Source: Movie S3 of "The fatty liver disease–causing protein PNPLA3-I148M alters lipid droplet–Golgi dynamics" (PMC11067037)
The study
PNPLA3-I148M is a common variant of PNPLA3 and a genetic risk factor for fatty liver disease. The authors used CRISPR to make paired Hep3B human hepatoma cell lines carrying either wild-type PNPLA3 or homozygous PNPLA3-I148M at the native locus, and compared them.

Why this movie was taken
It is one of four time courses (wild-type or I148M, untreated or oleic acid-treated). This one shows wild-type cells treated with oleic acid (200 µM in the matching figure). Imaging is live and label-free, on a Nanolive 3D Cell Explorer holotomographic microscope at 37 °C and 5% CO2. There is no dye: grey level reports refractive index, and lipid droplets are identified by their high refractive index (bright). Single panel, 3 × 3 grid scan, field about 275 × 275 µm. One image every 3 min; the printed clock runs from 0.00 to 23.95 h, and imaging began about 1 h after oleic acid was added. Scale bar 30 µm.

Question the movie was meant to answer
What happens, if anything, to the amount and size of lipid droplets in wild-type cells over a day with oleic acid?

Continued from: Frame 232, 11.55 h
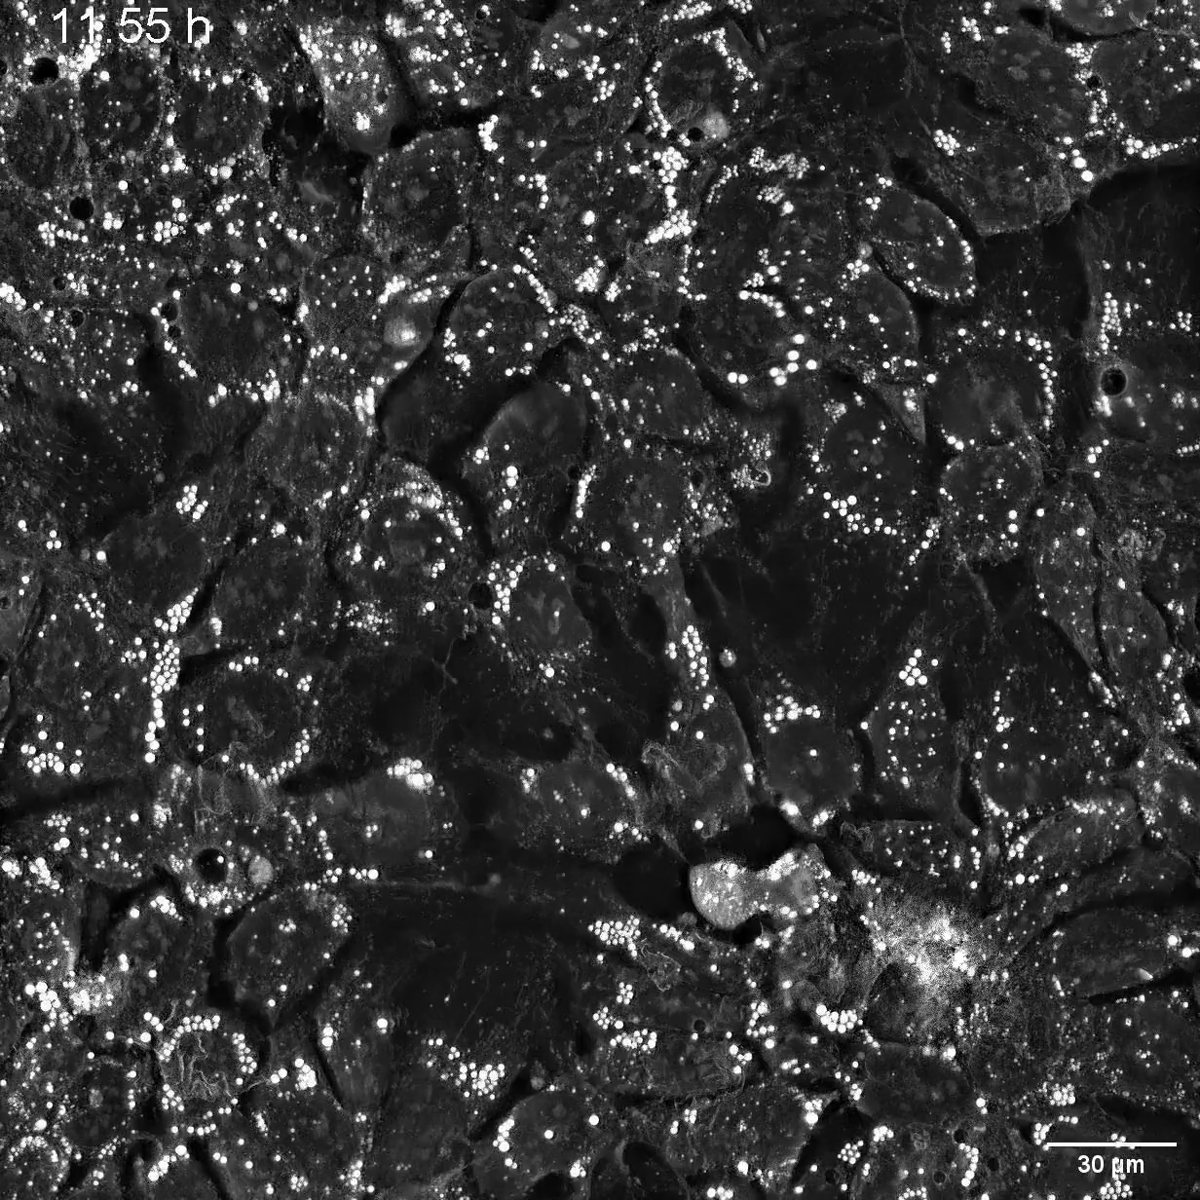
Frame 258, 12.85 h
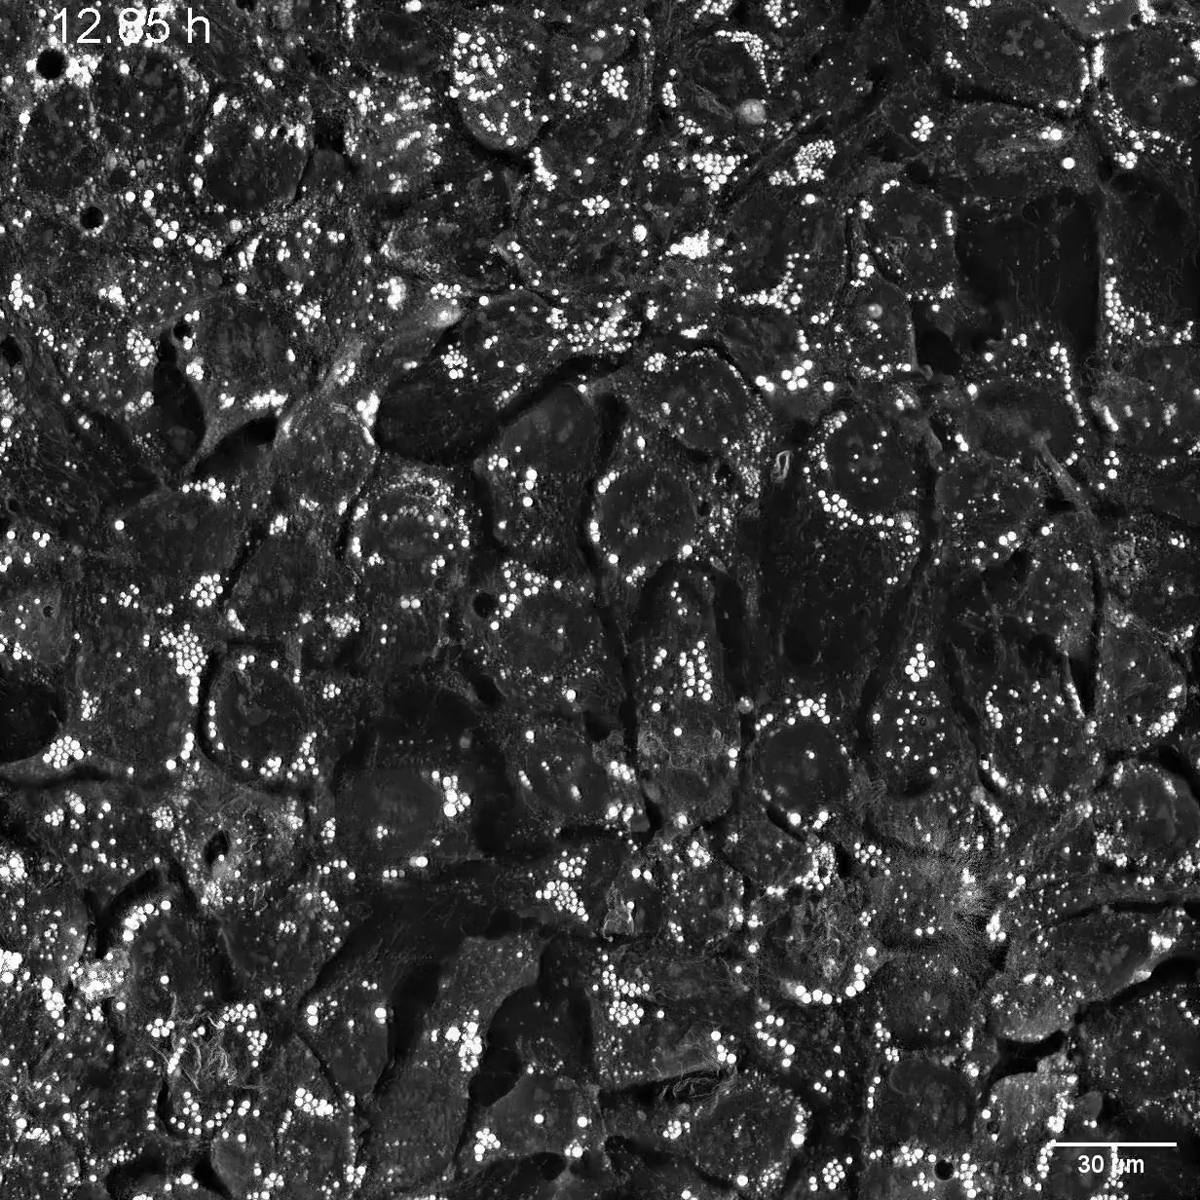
The cells are still adding to their fat while they divide: droplets cover about 9.2% of the field, up from 8.4% at 11.55 h, and number about 4,100. Many cells now hold fuller clusters and arcs of droplets about 2–2.5 µm across, alongside fine ones. Local triglyceride synthesis is probably enlarging some droplets while others are newly formed. One tight row opened into an arc of separate beads around a nucleus, so prolonged contact again didn't fuse it.

The dumbbell-shaped cell was in cytokinesis: its daughters separated by 11.75 h and had flattened with their droplets by 12.00 h, closing the gap. A cell toward the lower right then went through a clear mitosis without lifting off far. A band, probably the metaphase plate, crossed its middle at about 12.3–12.5 h; it elongated by 12.65 h, narrowed at 12.70 h and was two bodies by 12.75 h, which now flank a small gap. From plate to cleavage it kept its droplets as fine, separate beads.

The ragged granular mass drew into a better-defined body by 12.40 h, then lost its density by 12.65 h, leaving smoother, spread cytoplasm. My earlier reading of likely death now looks weaker: a stressed cell may have recovered and respread, although dispersal of remains over neighbours is possible.

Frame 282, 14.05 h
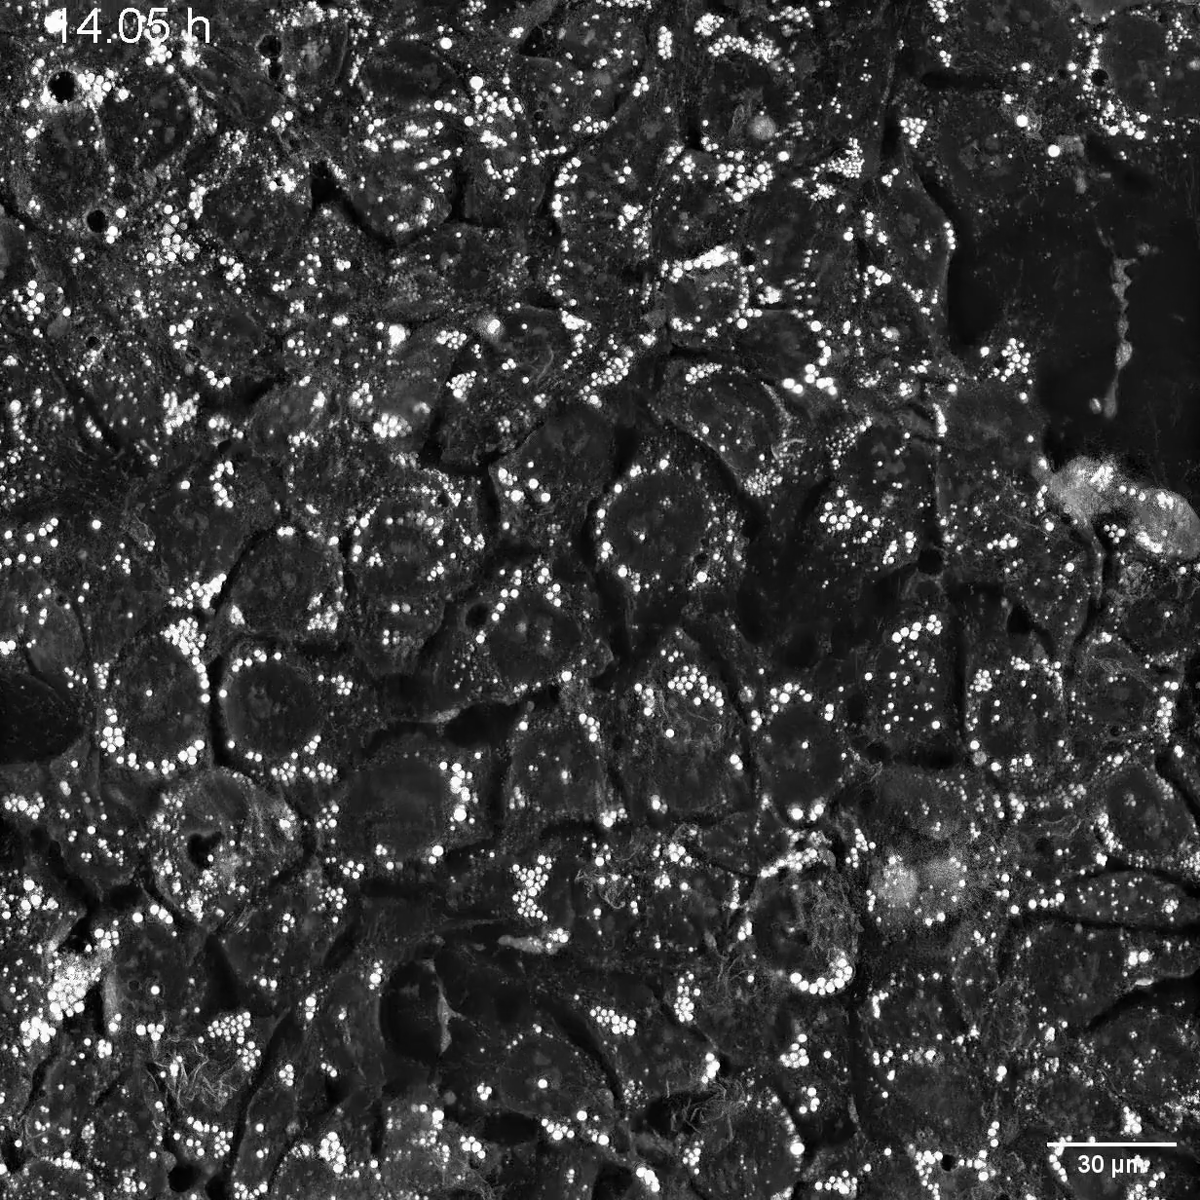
The cells keep cycling through mitosis while their triglyceride store grows, now mainly in larger droplets: droplet number is steady near 4,100, but those of 2 µm or more have risen by about a tenth since 12.85 h and droplet-covered area from about 9.2 to 9.8%. Several perinuclear rings look fuller, with separate droplets beside many fine ones, so synthesis still exceeds lipolysis.

In the upper left, a tethered cell crossed by a faint band, probably its metaphase plate, condensed by 13.25 h and became two dense bodies flanking a gap at 13.45 h. These flattened and largely closed the gap by 13.85 h, with droplets still present in the cytoplasm. The lower-right pair had also largely flattened by 13.05 h.

Near the right edge, a thin, spread cell withdrew into a dense body by 13.45 h, stayed round for roughly half an hour, then became two-lobed by 14.05 h, consistent with cytokinesis. Its long trailing process thinned and broke into a beaded strand, probably a retraction fibre left adhering to the substrate. A lower-central cell rounded similarly, but its outcome at the field edge is unclear.

Where the granular mass had smoothed out, a compact dense body about 10 µm across stood out again by 13.45 h, with a fainter second patch beside it by 14.05 h. Full recovery of that cell is therefore less certain; degraded remains may still be held there.

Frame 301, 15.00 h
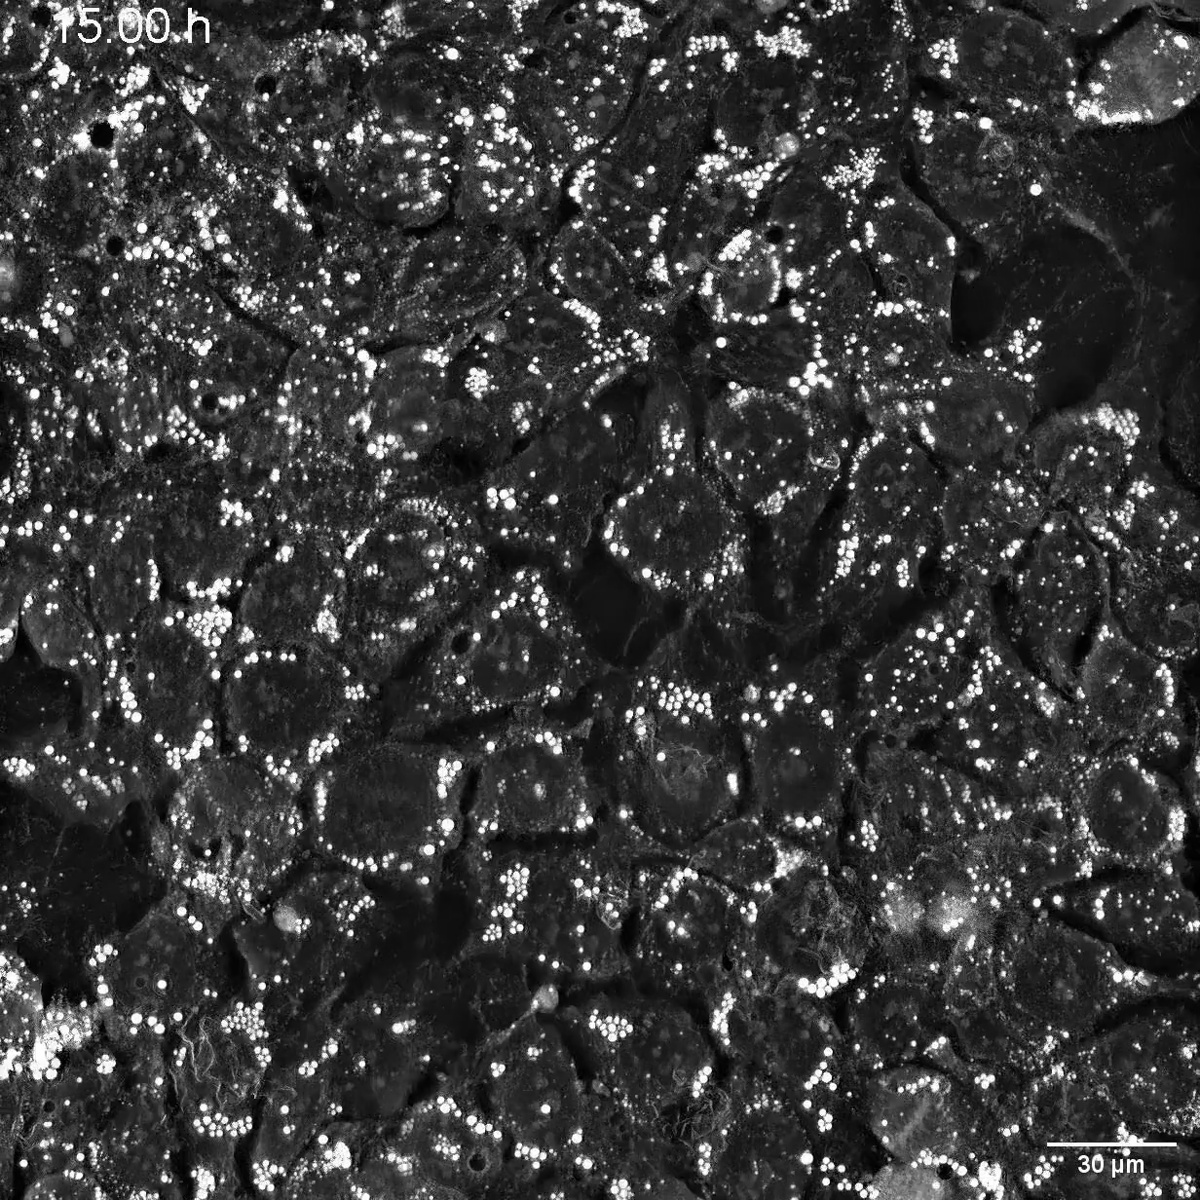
The cells are still adding triglyceride rather than burning it: droplet number has risen from about 4,100 to 4,300 within the hour and droplet-covered area from 9.8 to 10.3%. Perinuclear rows and rings, many of them made of droplets about 2–2.5 µm across, stay as separate beads meanwhile, so the gain again comes without obvious fusion.

The two-lobed cell at the right edge flattened between about 14.35 and 14.70 h with its droplets, supporting cytokinesis. Thin lamellae crept over part of the adjoining gap, and the beaded strand was gone by 15.00 h, perhaps retracted or covered. Near the upper right corner another cell is now dense, its droplets crowded along one margin, and may be entering mitosis. Toward the bottom right a rounding cell shows a distinct band across its middle, probably a metaphase plate. At lower left, cells pulled back, opening a gap beside a compact, droplet-packed cell.

Nearby, a cell's central vacuole shrank while a small dense body beside it moved off, sitting outside the cell by 14.90–15.00 h. The body did not form here: about 6–7 µm wide, it had drifted over neighbouring cells in the first hours and then rested next to this vacuole for most of the day. It is more likely an old cell fragment than fresh material pushed out by the shrinking vacuole.

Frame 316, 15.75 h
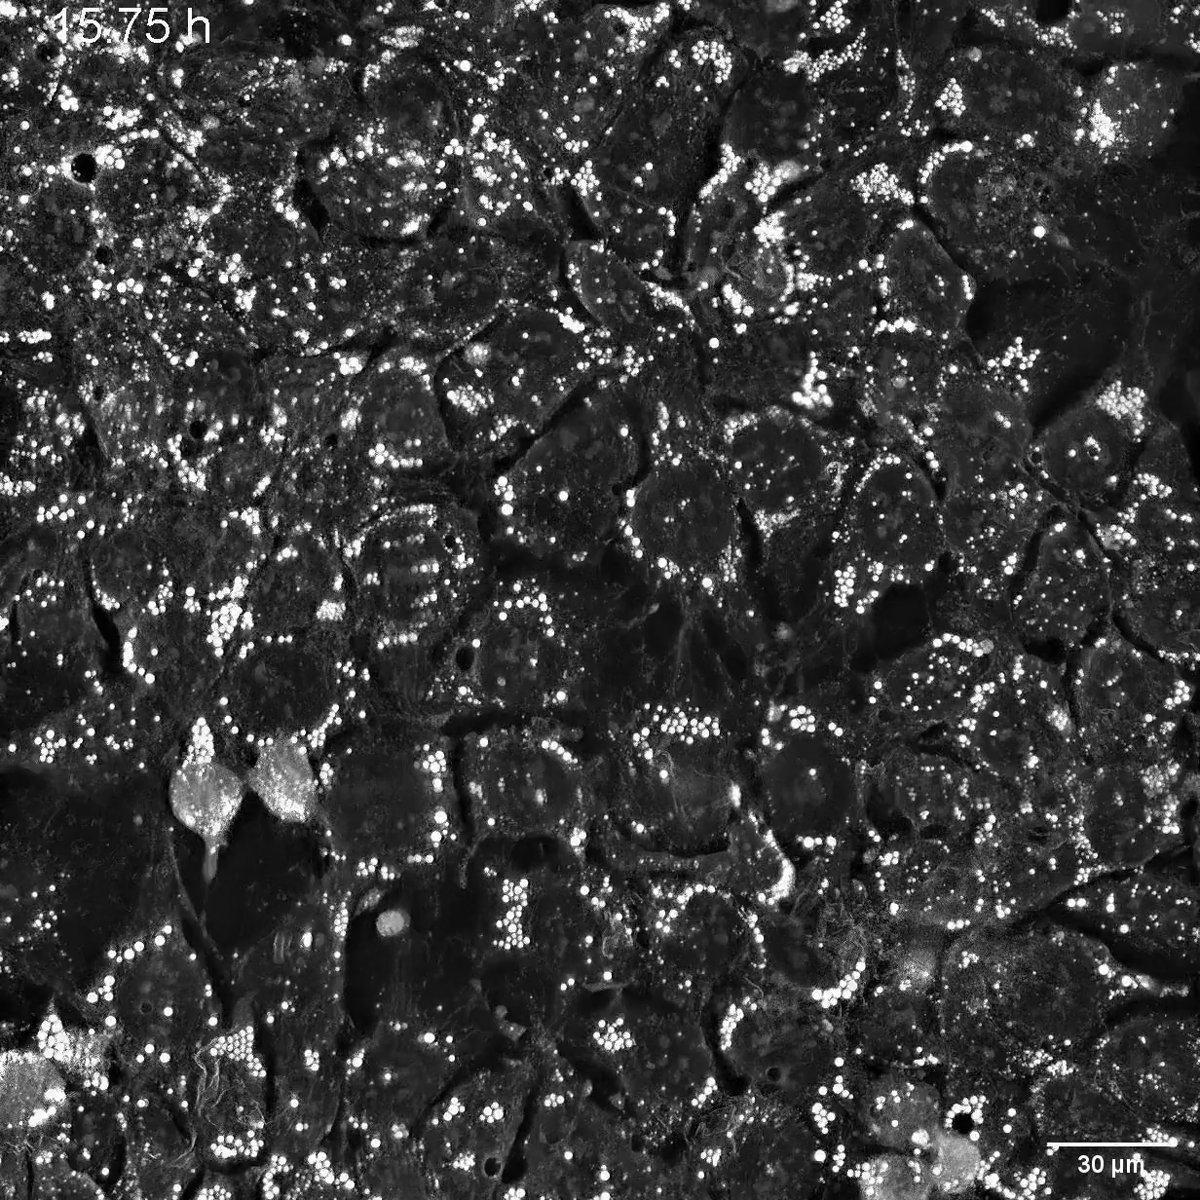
The lower-left cell that had held a central vacuole was entering mitosis. It lost the vacuole between 15.10 and 15.25 h, rounded into a dense body by 15.40 h, and split into two bodies within about 9 minutes after 15.60 h. That speed fits cytokinesis driven by a contractile actomyosin ring. Its droplets had crowded into a cap along one margin, and both daughters now carry separate droplets, so division again shares out the triglyceride store. The small dense body stayed apart from the dividing cell, so it isn't a daughter.

The dense cell near the upper right corner probably divided across the edge of the field. A faint band crossed it at about 15.15 h, it stretched toward the edge by 15.30 h, and by 15.40 h only a body about half as wide remained, still joined to the edge by a strand. That body then flattened around a ring of droplets; its sister would lie out of view. Thin cytoplasm now extends into the gap below it. Near the lower right edge, the cell with the metaphase-like band kept it until about 15.3 h, elongated by 15.5 h and had split by 15.6 h. The adjoining lobes there are its two daughters pressed against a separate round cell at the bottom edge.

Elsewhere droplets of about 2–2.5 µm remain discrete. The total shows no measurable change over these 45 minutes, too short a time to tell balance from slow storage.

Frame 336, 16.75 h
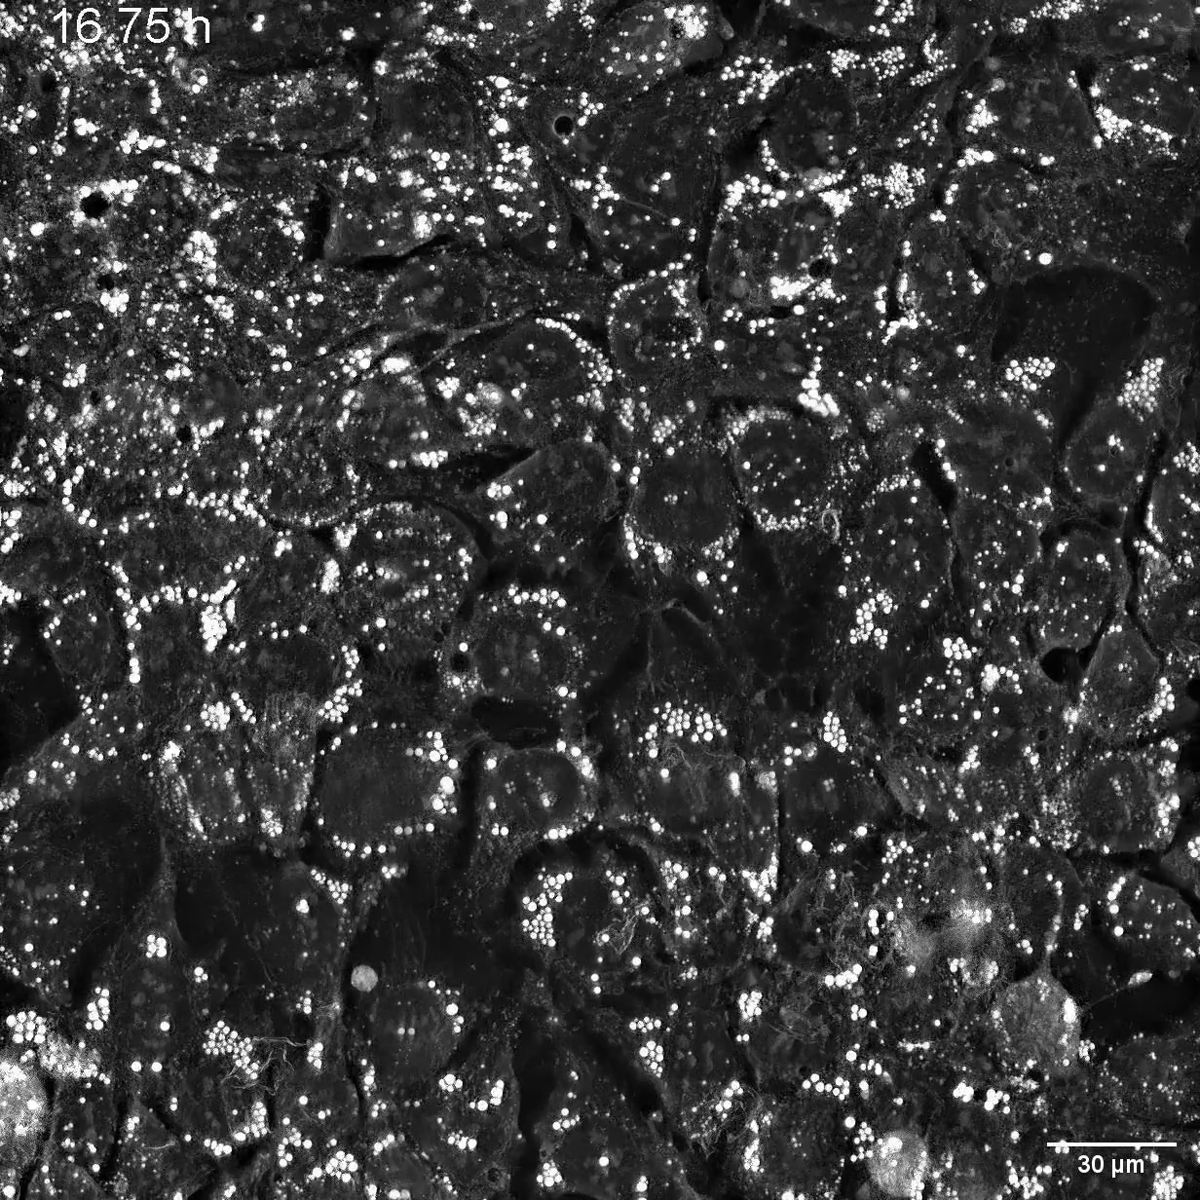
The lower-left daughters are leaving mitosis and re-spreading, with their inherited triglyceride still packaged in separate droplets. They stayed rounded and dense at 15.90 h, lengthened and lost density by 16.10 h, then flattened more gradually until they lay side by side by 16.75 h. This fits cortical tension falling and adhesions re-forming after cytokinesis. The cap of crowded droplets loosened into a row and then scattered beads, alongside many finer droplets, with no sign of wholesale fusion. The small dense body persists nearby, neither cleared nor taken up.

At lower right, a cell condensed from about 16.40 h and is now round, tethered by a thin process, with a gap opening beside it; it is probably entering mitosis. Of the earlier lobed group, the upper daughter had flattened by 15.90 h and the lower one lost its density between 16.1 and 16.5 h. The body that is still dense is the separate round cell beside them, whose fate is unclear. The upper-right corner cell has flattened, and thin cytoplasm covers much of the gap below it.

Droplets still become slightly more abundant over this hour, with covered area rising from about 10.2 to 10.6% of the field, so storage still runs a little ahead of lipolysis.

